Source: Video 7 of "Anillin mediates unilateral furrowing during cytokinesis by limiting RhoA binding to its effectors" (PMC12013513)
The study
The authors film the first division of the one-cell C. elegans zygote, deplete the multidomain protein anillin (ANI-1) by RNAi or replace it with altered versions, and measure proteins of the contractile ring.

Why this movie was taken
It follows the GTPase RHO-1 (worm RhoA) during ring constriction. Embryos express IT-RHO-1, RHO-1 with superfolder GFP inserted in an external loop, from mothers that also carry an untagged copy. Left panel: control; right panel: ani-1(RNAi). Embryos are not compressed. Each image is an end-on view of the division plane, made by cropping a 5-µm-wide equatorial zone from 21 z-planes (1.5 µm apart), turning it 90° and projecting maximum intensity. False colour shows intensity, apparently dark blue (low) to yellow (high). Signal weakens towards the bottom of the image, further from the objective. One image every 15 s; printed time is seconds after onset of furrow ingression. A black panel has no image at that time. No scale bar visible.

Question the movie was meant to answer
Does depleting anillin affect RHO-1 in the constricting ring?

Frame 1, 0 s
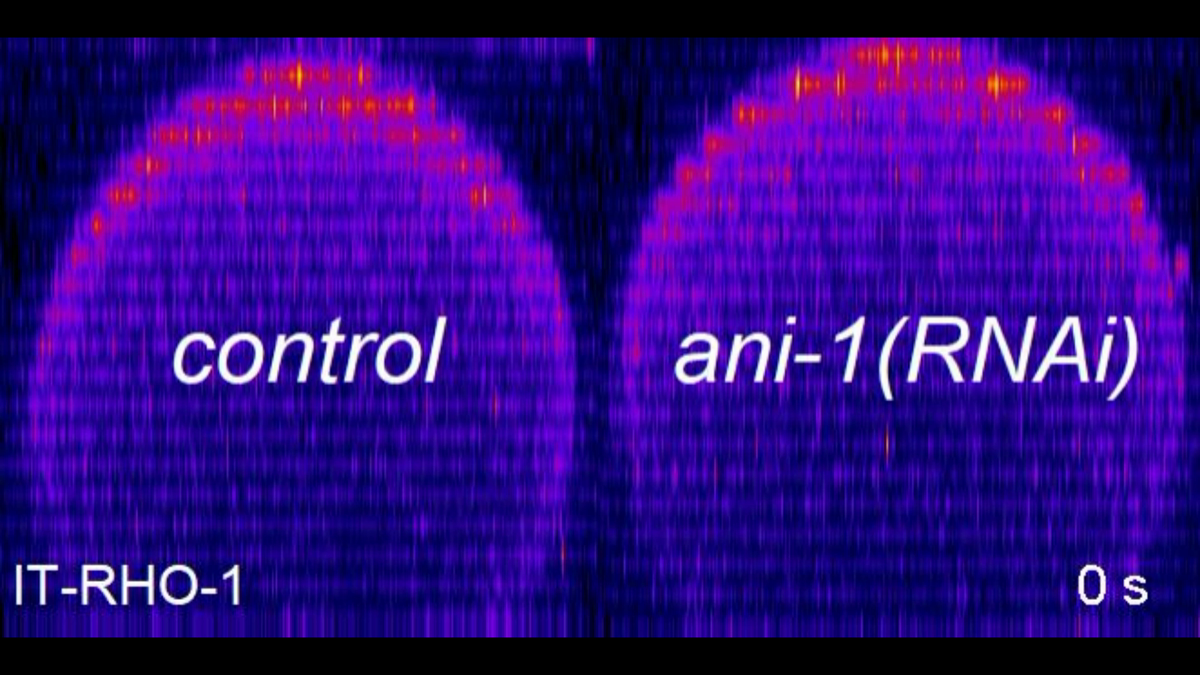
The one-cell worm zygote is about to divide itself in two, and we look end-on at its equator, where the contractile ring assembles beneath the plasma membrane. In the established pathway, the GEF ECT-2 loads RHO-1 with GTP there; active RHO-1 then turns on the formin CYK-1, which builds actin filaments, and Rho kinase, which activates myosin II. Anillin binds RHO-1, actin, myosin and septins, and is usually treated as a scaffold downstream of RHO-1. In mammalian cells, though, anillin can also prolong RhoA's stay on the membrane, so its loss might feed back on RHO-1 itself. The movie tests this. IT-RHO-1 reports where the protein is, not whether it carries GTP.

At furrow onset, neither embryo has visibly ingressed: RHO-1 follows the cell's outer edge and the division plane is still wide open. RHO-1 is enriched at the equatorial cortex over a weaker interior signal, probably mostly the cytoplasmic pool, which GDI would keep soluble. The cortical band is of broadly similar strength with and without anillin, so initial recruitment does not obviously need it. The fading away from the objective is optical, so it cannot tell us whether RHO-1 is unevenly distributed around the ring.

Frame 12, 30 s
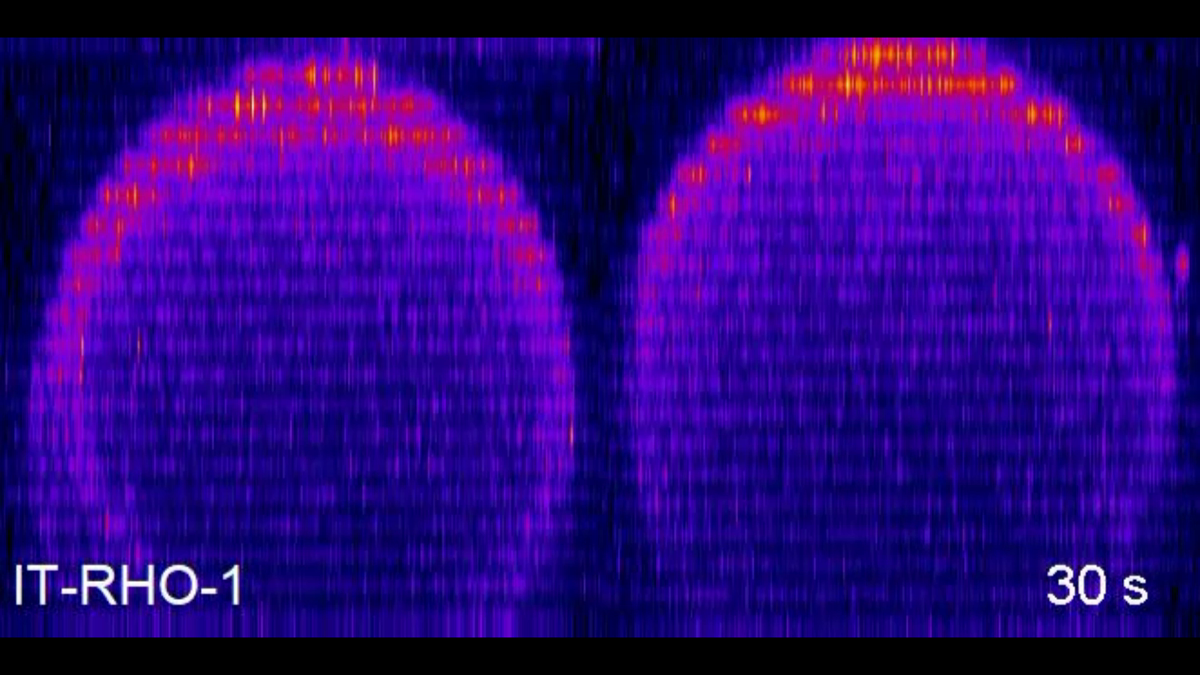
The control zygote is starting to furrow while RHO-1 builds up at the equatorial cortex, presumably because ECT-2 keeps activating it there. The control's RHO-1 band has widened inward, most clearly along one flank where an inner edge now stands apart from the cell's outer outline. The projection spans 5 µm along the cell axis, so this width probably combines the leading edge of a shallow furrow with the membrane flanking it, rather than a ring that has itself thickened.

Without anillin, RHO-1 has also risen, mainly along the arc nearest the objective, where it is at least as strong as in the control; on the flanks it is slightly weaker. The band still follows the outer edge, with no clear inward shift yet. So early RHO-1 accumulation still does not visibly require anillin. The interior signal has barely changed in either embryo, so neither bleaching nor emptying of the cytoplasmic pool is evident; the added cortical RHO-1 may be a small share of that pool. With one embryo each, the difference in band width may just reflect how far and how evenly each furrow has ingressed.

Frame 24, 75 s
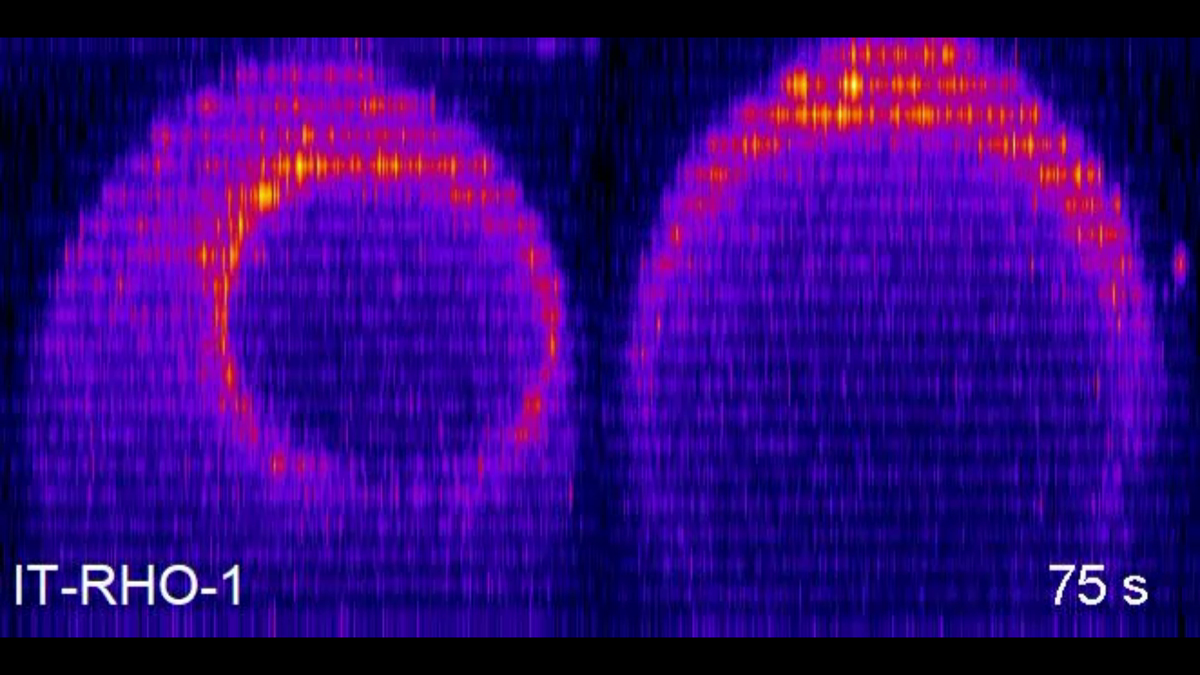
The control ring is now constricting quickly, and RHO-1 travels with it. RHO-1 lines a complete ring at the furrow tip, with weaker signal on the membrane left behind it, as expected if RHO-1 stays most enriched where ECT-2 activates it and actomyosin pulls. The ring closes off-centre: one flank and the top and bottom arcs sweep inward, while the opposite flank stays close to the cell's outer edge. The bottom arc probably appears brighter partly because it has moved nearer the objective.

Without anillin, the zygote keeps a wide opening and only a shallow ingression, slightly deeper at the top and one flank but far less one-sided than the control's. Its cortical RHO-1 has nevertheless strengthened and widened, so lack of RHO-1 at the cortex does not explain the late furrow in this embryo. Poorer organisation of actin, myosin and septins could, but the delay may also be particular to this pair: in the same study's end-on myosin movie, the depleted embryo ingresses ahead of its control. In earlier worm work, anillin or septin loss also made furrowing more symmetric (PMC10709429). Because the openings now differ so much, RHO-1 is best compared at matched ring size.

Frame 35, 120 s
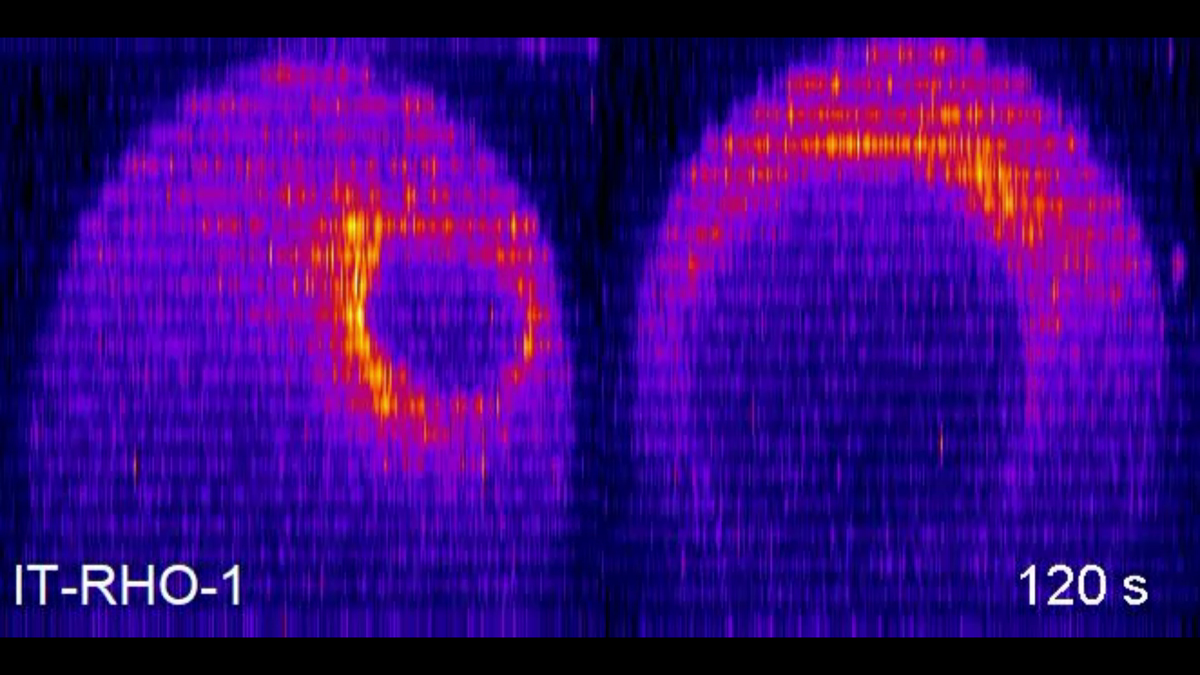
The control ring keeps closing at a steady pace, its opening shrinking to about half its width in 45 s, while RHO-1 grows denser at the furrow tip, especially along the flank that sweeps inward. Continued activation by ECT-2 and compaction of cortex as the ring shortens could both contribute. RHO-1 stays weaker on the membrane behind it.

Without anillin, the furrow is now ingressing clearly, so constriction is delayed rather than blocked. The top and one flank lead, so asymmetry is weaker and later here, not absent. This opening is now about as wide as the control's at 75 s. At that match, RHO-1 is at least as strong along the top arc but weaker and more diffuse on the flanks, without the control's crisp rim. Anillin may therefore help focus RHO-1 at the tip rather than recruit it, though a less steep furrow could look similar, and the lower arc is too dim to judge.

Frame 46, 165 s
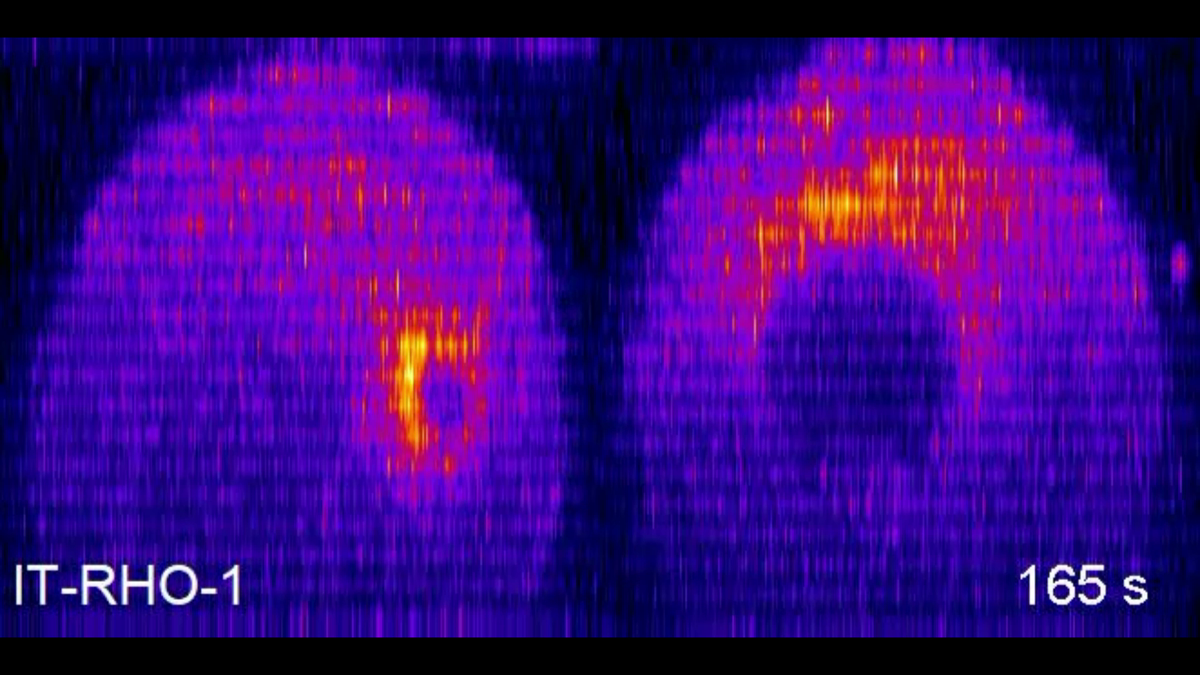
The control ring is nearing closure: its opening has shrunk to under a third of its width at 120 s. The flank that had stayed by the cell edge has now moved inward too. RHO-1 remains concentrated on the inward-sweeping side of the small ring, so ECT-2 is probably still activating it there late in constriction, with ring compaction perhaps adding to the density.

Without anillin, the furrow now advances steadily from the top and both flanks, nearly as fast as the control did between 75 and 120 s, so most of this embryo's lag of about 60 s arose early. Its opening is about as wide as the control's was at 105 s. At that match, RHO-1 on its leading top arc is about as dense as on the control's leading flank, but spread over a band roughly twice as broad. Its flanks are weaker and wider than even the control's trailing flank, at similar depth. This strengthens the idea that anillin helps concentrate RHO-1 at the furrow tip, although furrow shape and embryo-to-embryo variation could still contribute.

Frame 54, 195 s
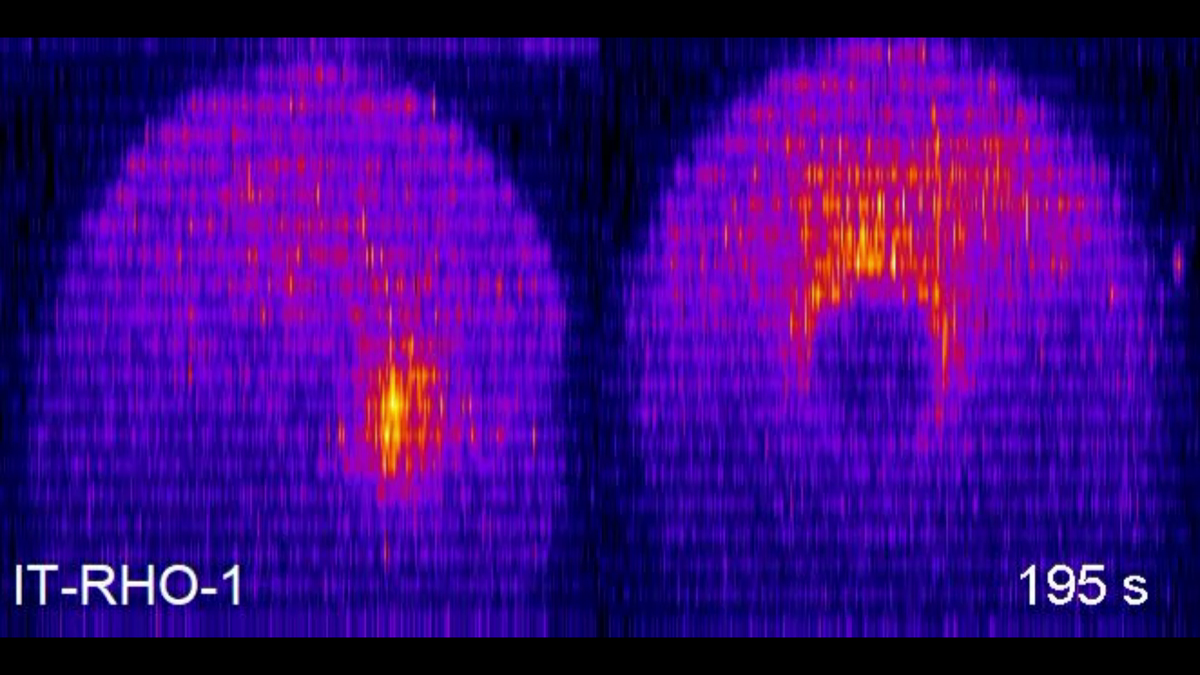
The control ring has now closed as far as this view can resolve: its opening was almost gone at 180 s and has vanished by 195 s, leaving a compact RHO-1 focus where the ring converged off-centre. RHO-1 therefore outlasts the visible opening, probably at the ring remnant that matures into the midbody ring around the spindle midzone. Whether it is still GTP-loaded, and whether a narrow bridge remains, cannot be read here.

Without anillin, constriction continues, narrowing the opening by about two fifths in 30 s, only slightly slower than the control did from the same starting width, so actomyosin still drives ingression effectively. Its flanks now carry a stronger, narrower RHO-1 rim, while the top patch stays broad. This tempers my earlier suggestion: RHO-1 can focus at the tip without anillin, as the shrinking ring compacts cortex or the furrow steepens. Yet its densest part remains weaker than the control's leading flank was at this ring size (135 s), so anillin may make that focusing earlier or tighter.

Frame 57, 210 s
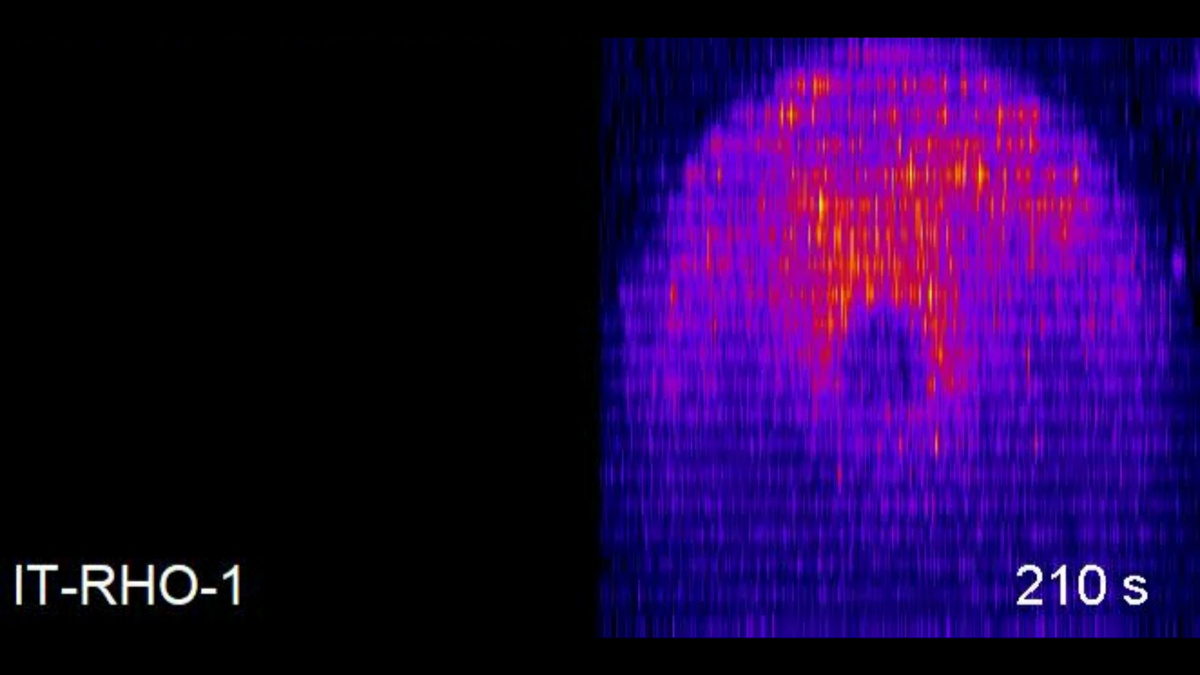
Without anillin, the zygote is still constricting 15 s after the control's opening vanished, and its ring closes at an undiminished pace: the opening has narrowed by nearly another third in 15 s, at about the same speed as over the previous 30 s. The lower arc has moved up and gained some RHO-1, though it remains dim. Actomyosin therefore still drives late constriction without anillin. The control has no image here, so the fate of its RHO-1 focus cannot be followed.

RHO-1 now behaves differently around the ring. The flank rims stay about as dense and narrow as at 195 s, so tip focusing there is sustained. The leading top arc, however, has lost its bright edge, and RHO-1 is spread broadly over the membrane behind it toward the cell's outer edge. Bleaching alone would not dim one arc and spare the flanks, so RHO-1 may be less well held on the top arc, although furrow tilt within the projection could contribute. Anillin may help keep RHO-1 at the tip, but this is one time point in one embryo.

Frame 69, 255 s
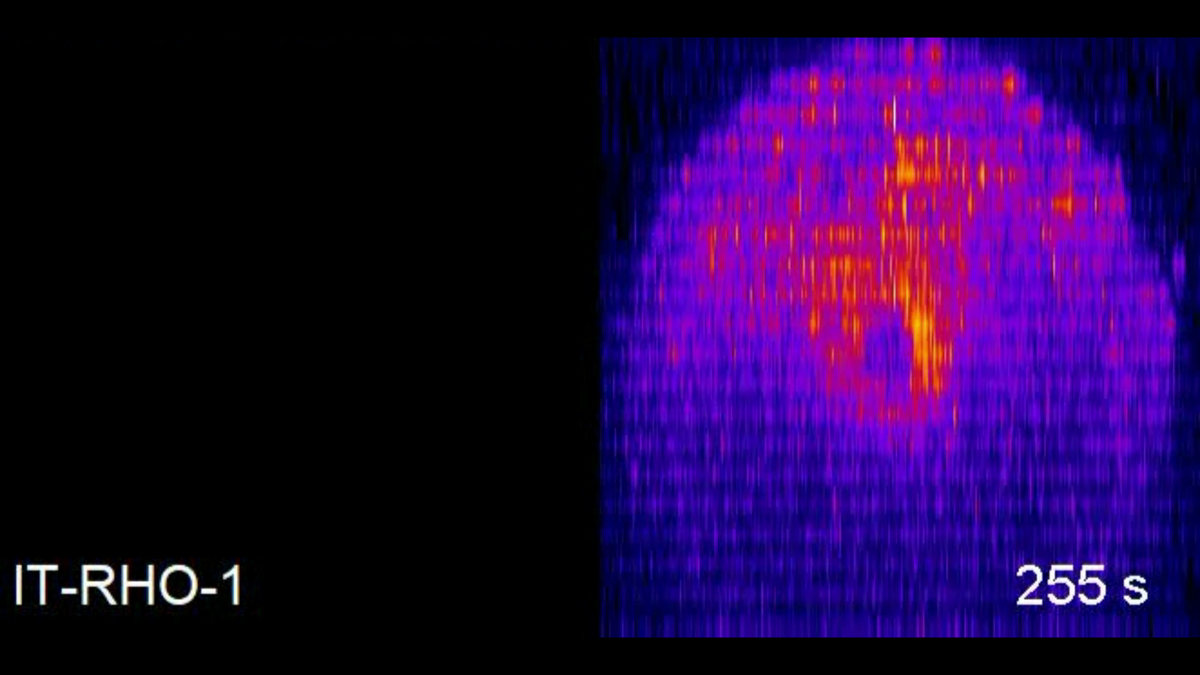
Without anillin, the zygote is still closing its ring 60 s after the control's opening vanished, but constriction has slowed: the opening has narrowed by only a little under half in 45 s, after losing nearly a third in the preceding 15 s. The lag behind the control at the same ring size has grown from about 60 s to 90 s. Actomyosin still shortens the ring, though perhaps less efficiently at this small size, where the spindle midzone could also resist.

RHO-1 meanwhile grows denser around the small opening: the lower arc joined the flanks in a nearly complete ring by 240 s, and one flank, brightening steadily, is strongest at 255 s. RHO-1 can therefore accumulate at the tip without anillin, through continued activation, compaction or both. Some RHO-1 still trails in a patchy streak from the ring toward the top of the cell. That may be protein left on the membrane behind the tip, as imperfect focusing would predict, or a fold in the furrow within the projection.

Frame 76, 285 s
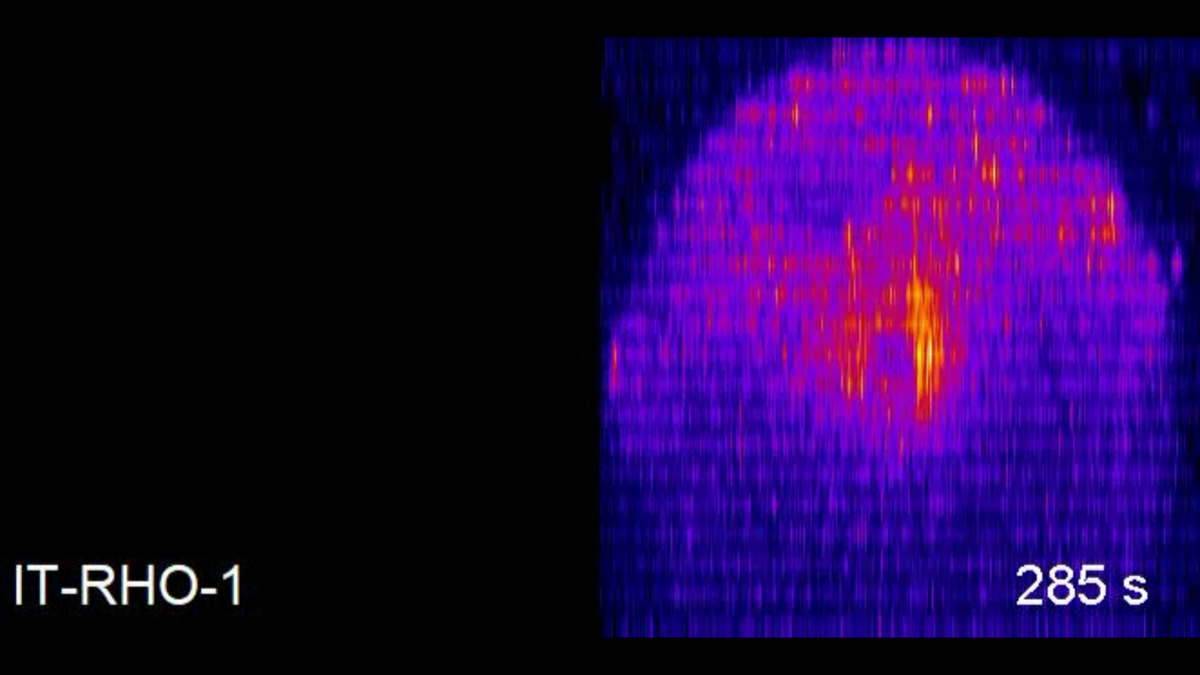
Without anillin, the zygote's ring is still closing, slowly, toward the end of constriction. The opening's width has hardly changed in 30 s, but it has lost about a third of its height and RHO-1 signal has filled in across it, so only a faint hollow remains 90 s after the control's opening vanished. This resembles the control at 180 s, one image before its opening disappeared. The remaining actomyosin therefore still shortens the ring, though over a longer final stretch than in the control; such a small opening is hard to measure here.

RHO-1 persists beside the opening and stays one-sided: the flank that was already strongest now carries a dense, elongated band, while the opposite flank brightened at 270 s and then weakened. The streak toward the top of the cell has faded, and a rounded area of weak RHO-1 has opened beside it since 270 s. The division plane may be tilting or the daughters changing shape within the projection, although trailing RHO-1 could also be leaving the membrane. Slow closure here is not explained by overall loss of RHO-1 from the ring, although its activity remains unknown.

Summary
ECT-2 is known to activate RHO-1 at the equatorial cortex, where RHO-1 turns on formin and myosin II to build and shorten the contractile ring. At 0 s, RHO-1 lined the equatorial cortex of both zygotes at similar strength. By 75 s, the control had drawn RHO-1 into a crisp, complete ring at the furrow tip, with one flank leading and weaker signal on the membrane behind it. RHO-1 became denser as this ring closed off-centre (165 s), and a compact focus outlasted the opening (195 s).

Without anillin, cortical RHO-1 strengthened by 75 s but the furrow stayed shallow. Ingression was clear by 120 s, with RHO-1 spread broadly over the leading top arc. The ring then closed nearly as fast as the control's mid-phase. RHO-1 rims sharpened on the flanks by 195 s, while the top arc stayed diffuse at 210 s. RHO-1 formed a nearly complete ring around the small opening by 240–255 s. Closure slowed after 210 s but continued, leaving a faint hollow with dense RHO-1 on one flank at 285 s.

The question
This movie answers partly. Anillin depletion does not visibly prevent RHO-1 recruitment: the cortex is about as rich as the control's at 0 s and strongly enriched at 75 s. RHO-1 does appear less tightly focused at the furrow tip. At matched openings, the depleted embryo at 120 s and 165 s has a broader, less sharply edged zone than the control at 75 s and 105 s. At smaller matched openings (195, 210 and 255 s against 135, 150 and 165 s), its densest part is roughly a fifth to a third weaker on the display scale. Depth does not readily explain the first of these comparisons, since the depleted embryo's densest arc lies nearer the objective. Flank rims from 195 s show that anillin is not strictly required for concentration. In the study's surface view of the cortex, RHO-1 also looks smoother and less clustered without anillin. One embryo per condition, differing furrow shapes and the thick projection prevent a firm claim about amount. The probe reports location, so RHO-1 activity remains unanswered.

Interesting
First, RHO-1 accumulates well before the depleted furrow deepens (75 s). The lag behind the control is about 45 s by 120 s, 60 s between 165 and 210 s, and 90 s by 255 s, so it arises early and again late. Anillin may help convert RHO-1 into organised contractility. I am confident of the delay in this pair but doubt it is general: in the study's myosin end-on movie the depleted embryo is ahead of its control. Timing many embryos from anaphase, with myosin and cortical flow imaged alongside RHO-1, would test this.

Second, small rings carry RHO-1 unequally: on the inward-sweeping flank in the control (165 s), and on one flank without anillin (285 s). Local activation or uneven cortex compaction could explain it. The asymmetry is clear, but furrow tilt could contribute. A membrane marker as ratio reference, plus end-on mounting, would separate these.

Third, RHO-1 persists beside the slowly closing opening at 285 s. It could be active but poorly coupled to contraction, inactive but retained, or held at a maturing midbody. I am unsure which. FRAP, acute ECT-2 inactivation and an activity biosensor would help; an anillin-derived sensor could itself replace some anillin function, so an independent one is preferable.

